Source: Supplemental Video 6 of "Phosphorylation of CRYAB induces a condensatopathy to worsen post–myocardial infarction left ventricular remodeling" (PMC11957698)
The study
The authors examine how CRYAB, its mutants and its phosphorylation at serine 59 affect the protein's behaviour in cultured cells, and study its role in mouse and human hearts after injury.

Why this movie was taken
It belongs to a set testing full-length CRYAB and its separate parts in a light-controlled assay. HEK293A cells were transfected with a construct joining a test protein to mCherry (red, shows where the fusion protein is) and Cry2, a plant protein that responds to blue light. Here the test protein is probably one part of unmutated CRYAB, most likely the alpha-crystallin domain; the caption does not name it, so the N- or C-terminal part is possible. Live confocal imaging, 40x oil objective, 24 h after transfection; 488 nm light activates Cry2 and 561 nm light images mCherry. Single panel, red channel only. Scale bar 10 µm. No clock is printed; the paper's matching stills cover 0 to 300 s of light activation, but the movie's own timing is not stated.

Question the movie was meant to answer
Does the distribution of the red fusion protein in the cell change during blue-light exposure, and if so, how?

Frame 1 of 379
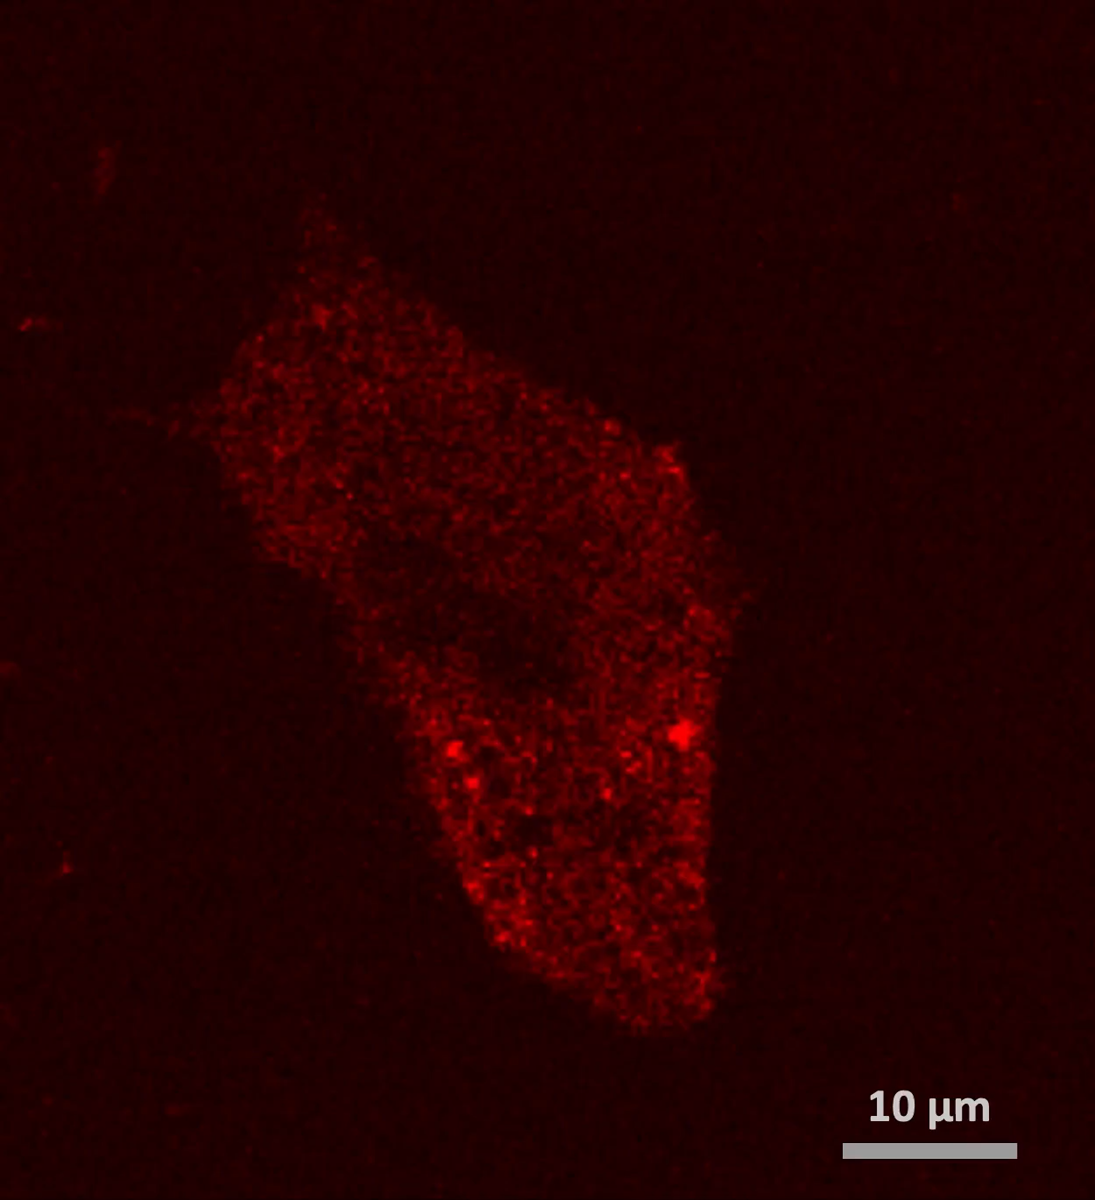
The fusion protein is mostly dispersed through the cytoplasm of this HEK293A cell, so most of it is probably still in small, soluble assemblies. mCherry fills the cell body out to its tapering ends and is weaker in a broad central area, probably the nucleus, which a fusion this large would enter poorly. Small dark gaps in the cytoplasm are probably organelles or vesicles that exclude it.

CRYAB is a small heat-shock protein that binds unfolding clients. In other work, its alpha-crystallin domain forms dimers, while the flanking N- and C-terminal regions help link dimers into larger, exchanging oligomers. Cry2 absorbs blue light through its flavin and self-associates within seconds, reversing over minutes in the dark. Light therefore raises the fusion's valency, and the assay asks whether the attached CRYAB part, probably the alpha-crystallin domain, has enough weak self-affinity to turn that push into condensates. If not, the protein should stay dispersed.

A few foci already stand out, the largest about 1.5 µm across near one cell edge. They could be overexpression aggregates, mCherry held in lysosomes, or early Cry2 clusters if illumination has begun. They set the baseline for judging new foci; the finer graininess is probably largely detector noise.

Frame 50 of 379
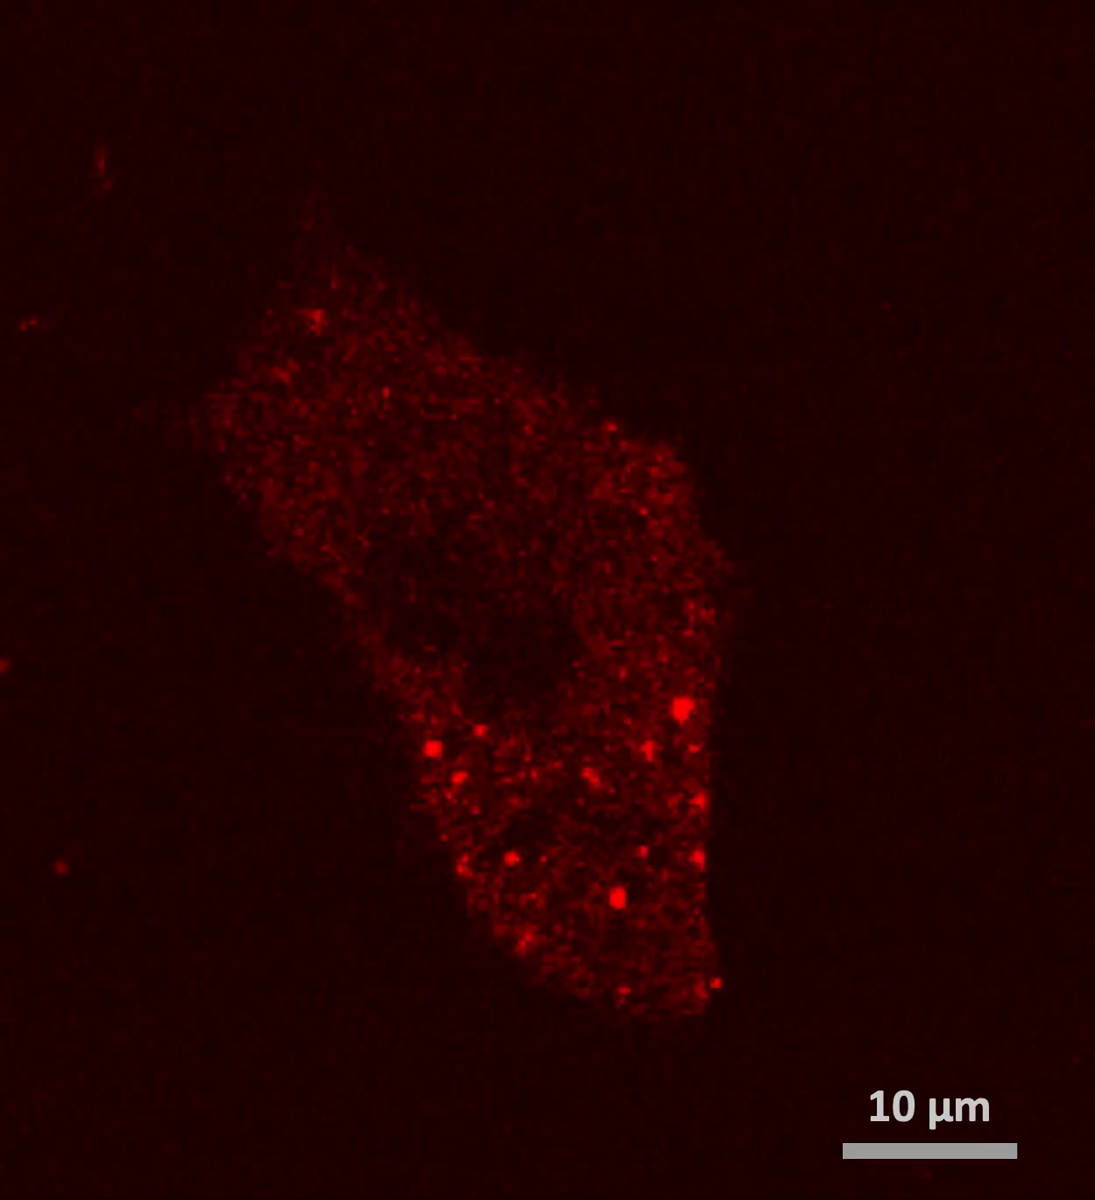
The fusion protein is now gathering into more discrete cytoplasmic foci, as expected if light-driven Cry2 self-association is raising its valency. Roughly a dozen compact foci stand out, against a few at the start. One in the middle of the lower cytoplasm was absent at first, appeared abruptly by about frame 13 and persisted, and others formed later along the cell edge. New foci at separate sites suggest local nucleation and growth, but some probably drift into the focal plane, because the largest pre-existing focus itself does so: it fades to a haze from about frame 13 and is compact and bright again by 25. A body that size would hardly dissolve and reform during illumination, so single appearances and losses need caution. It ends with little net growth.

Most foci lie in the cytoplasm on one side of the nucleus, and few form elsewhere, perhaps because fusion protein or nucleating sites are locally richer there.

Much of the protein remains dispersed, so conversion is partial. Whole-cell mCherry drops by almost a fifth, mostly within the first few scans, so bleaching explains much of the dimming; beside the nucleus the dispersed pool falls slightly more than the total, as recruitment would predict. Cry2 itself assembles into tetramers in other work (PMC12661439), so these foci do not yet show that the CRYAB part drives condensation.

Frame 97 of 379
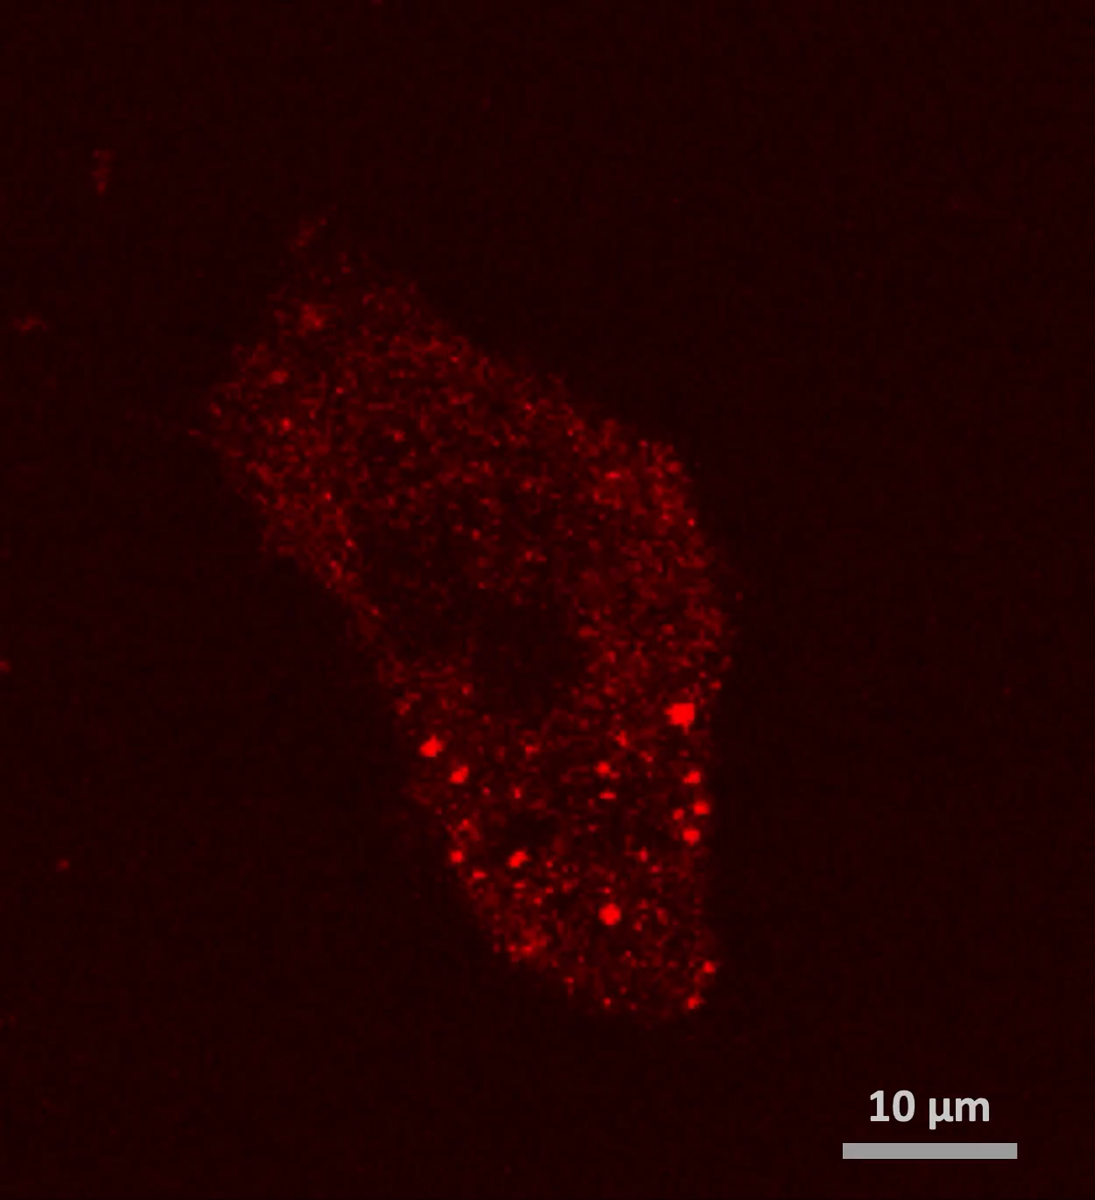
The fusion protein keeps collecting into cytoplasmic foci without clear slowing: in the cytoplasm beside the nucleus the share of mCherry held in foci rises from about 19 to 26%, while the main foci persist and small ones are added. The dispersed pool there falls by about 17% while total mCherry falls by only about 8%, so recruitment and not bleaching alone is thinning it. The mid-cytoplasmic focus has kept its compact shape while shifting by about 1 µm, so it is a lasting body that can move, perhaps with cytoplasmic flow or on a vesicle.

The clearest addition is along the cell edge below the largest focus. Two foci there stayed 1–2 µm apart, and a third joined them by about frame 93. They remain separate, which could mean tethering, slow movement through crowded cytoplasm or gel-like material; without clear contact, this says little about fluidity. Another small focus beside the opposite edge lasted only briefly, and may have merged, dissolved or left the focal plane.

Cytoplasm beyond the nucleus still makes few strong foci, and its dispersed pool hardly changes, so conversion remains partial and uneven. Limited self-affinity, or too little protein locally, could hold it back so far.

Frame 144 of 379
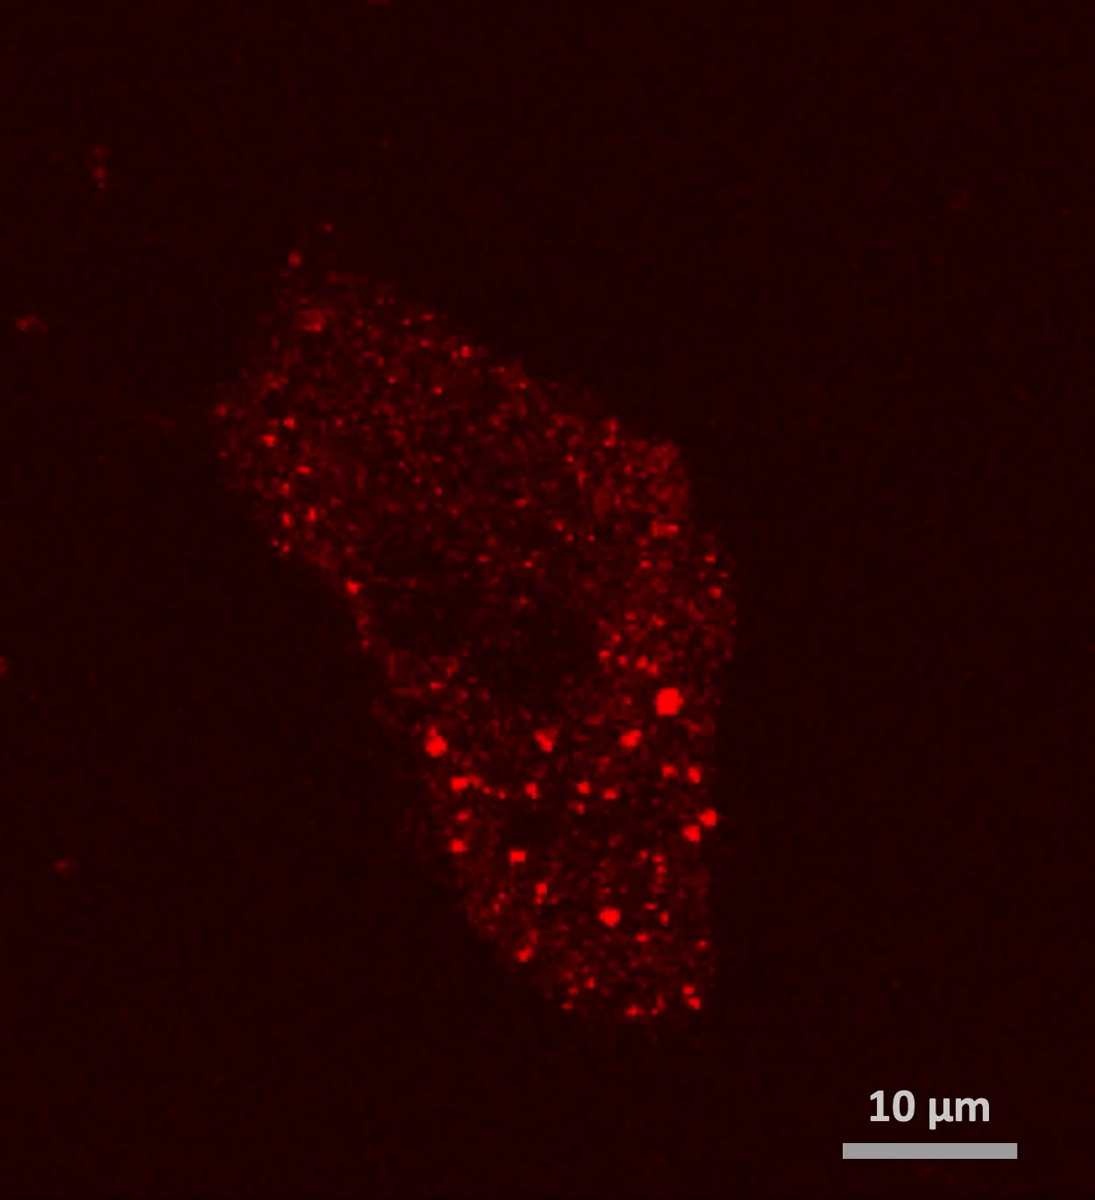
Conversion has not stalled: the fusion protein is still nucleating new foci, now across more of the cytoplasm. In the focus-rich cytoplasm beside the nucleus, two clear foci emerge near the nuclear border by about frame 113 and persist with small shifts. Cytoplasm on the far side of the nucleus, previously almost without strong foci, now holds many small, distinct ones, especially near the cell edges. That region therefore seems slower rather than unable to condense, perhaps because it holds less fusion protein. The probable nucleus stays largely free of foci.

The dispersed pool between foci looks thinner and more punctate, consistent with recruitment into clusters as well as bleaching.

The largest focus moves inward by about 1 µm; it looks elongated near frame 128 and compact again by 136. That could be a small focus fusing and relaxing, but motion or brief overlap would look the same. The paired foci at the nearby edge still stay separate, so coarsening is limited, and fluidity remains unproven.

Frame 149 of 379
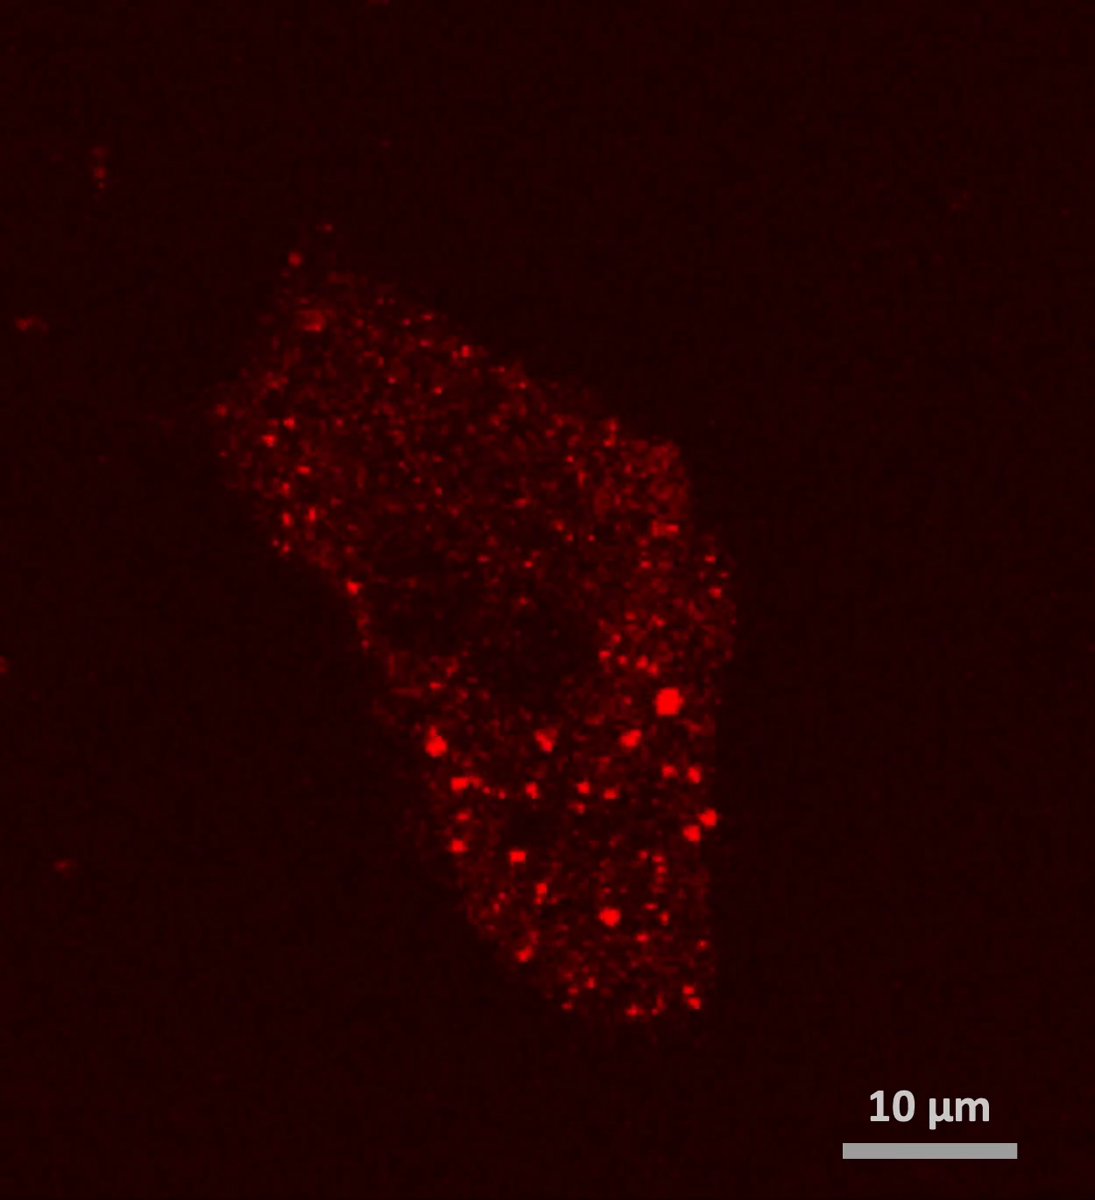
The fusion protein shows no detectable change over this interval: every focus, including the largest one, the pair at the nearby cell edge and the small ones beyond the nucleus, keeps its position, shape and brightness, and the dispersed pool is equally unchanged. Even the fine speckle between foci stays the same, although live cytoplasm and detector noise should both alter it from scan to scan, so these frames are probably a single confocal scan held on screen.

The stillness is therefore not evidence that the condensates have arrested, gelled or reached equilibrium with the soluble protein. It also means that neighbouring movie frames are not always independent time points, so persistence over a few frames says little about how stable a focus is. The reading of partial, still-progressing conversion into separate cytoplasmic foci stands until a new scan appears.

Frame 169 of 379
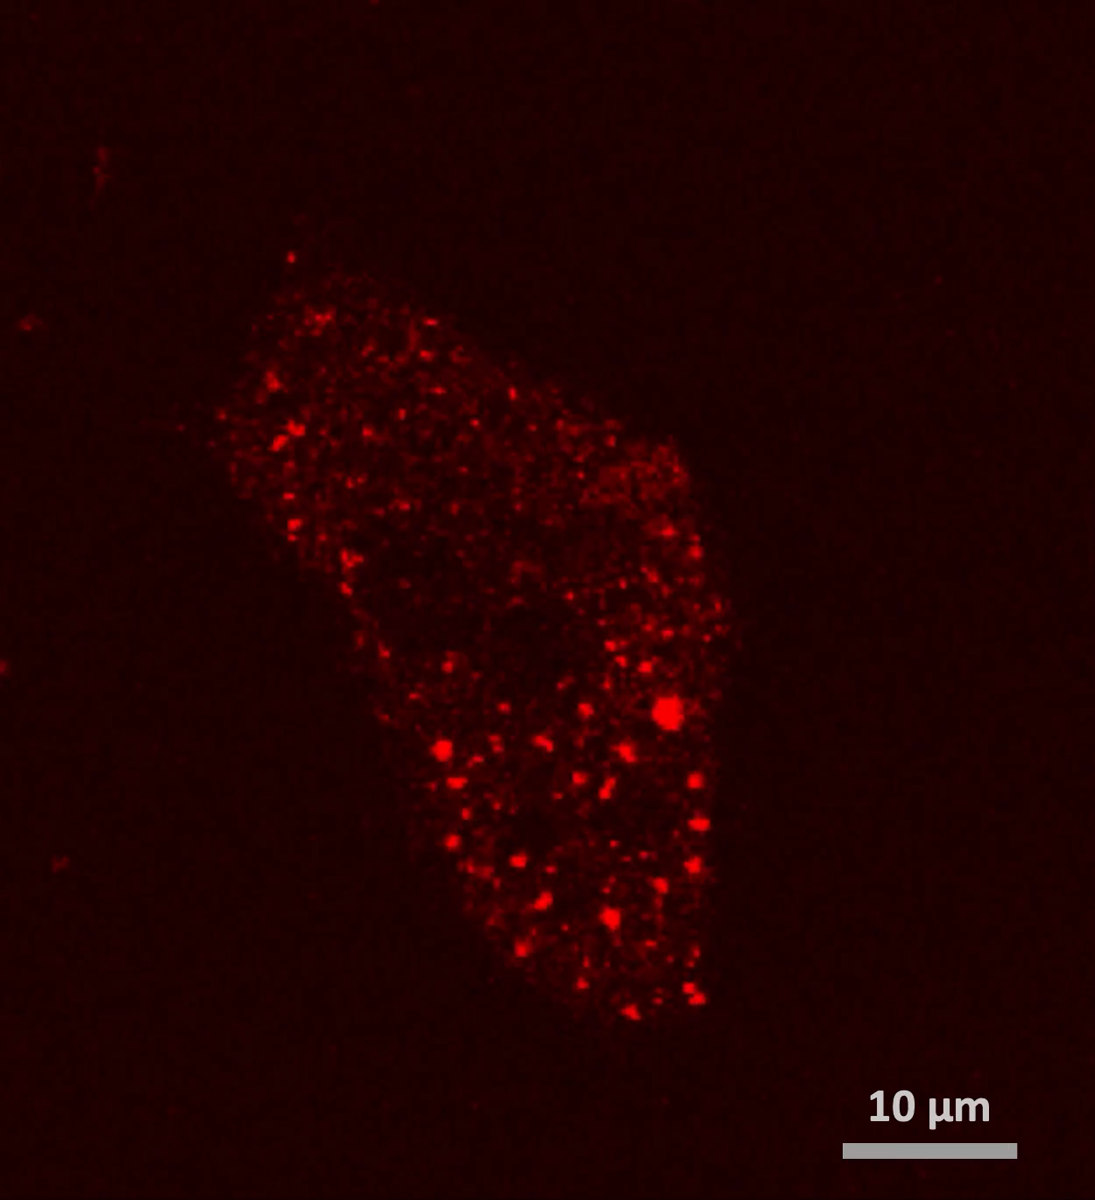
The fusion protein's foci are still mobile and may be starting to coarsen, while conversion continues, most clearly beyond the nucleus. The largest focus keeps roughly its earlier size until about frame 166, then looks broader at 169, about 1.9 µm versus 1.5 µm, and remains compact. Small foci crowd beside it near the nuclear border around frames 159–166 and are less evident afterwards, so it may have absorbed some. A shift in focal depth could also enlarge its profile, and no merger is caught directly. The large focus near the opposite edge loses a small protrusion by frame 156 and rounds up, which is compatible with liquid-like relaxation but equally with a neighbour moving away.

The paired foci at the cell edge drift from about 1.3 to 2.4 µm apart, which weakens my earlier suggestion of tethering.

Beyond the nucleus, the share of mCherry held in foci rises from about 11 to 15%, and some foci look coarser, with darker cytoplasm between them. Total mCherry there hardly changes over the interval, so this is recruitment more than bleaching, and conversion remains incomplete.

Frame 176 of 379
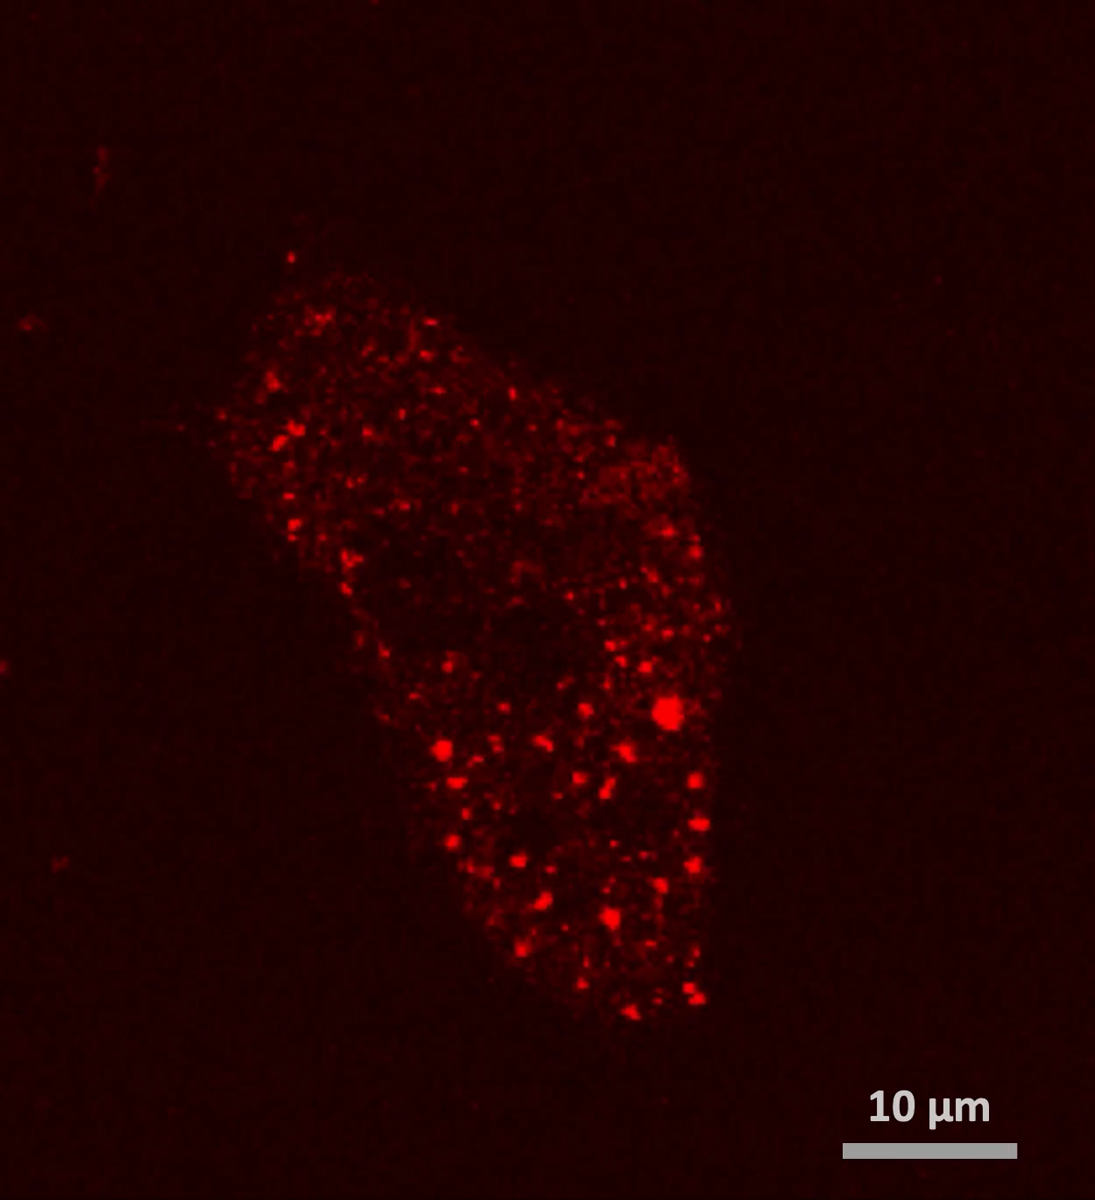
The fusion protein shows no visible change here: the enlarged focus near the nuclear border, the separated foci along the cell edge and the small foci beyond the nucleus all keep their positions, shapes and brightness. The fine speckle of the dispersed pool is also unchanged, as in the earlier still stretch, so this is probably one confocal scan held on screen and not a cell whose condensates have stopped exchanging or moving.

That limits the coarsening I described at frame 169. The broader profile of the largest focus probably rests on a single scan, and its persistence here does not confirm growth over a brief shift in focal depth. If scans are this sparse, small foci could also meet and fuse between them unseen, so the lack of a captured merger is weak evidence against liquid-like behaviour. Partial conversion into separate cytoplasmic foci remains the best reading.

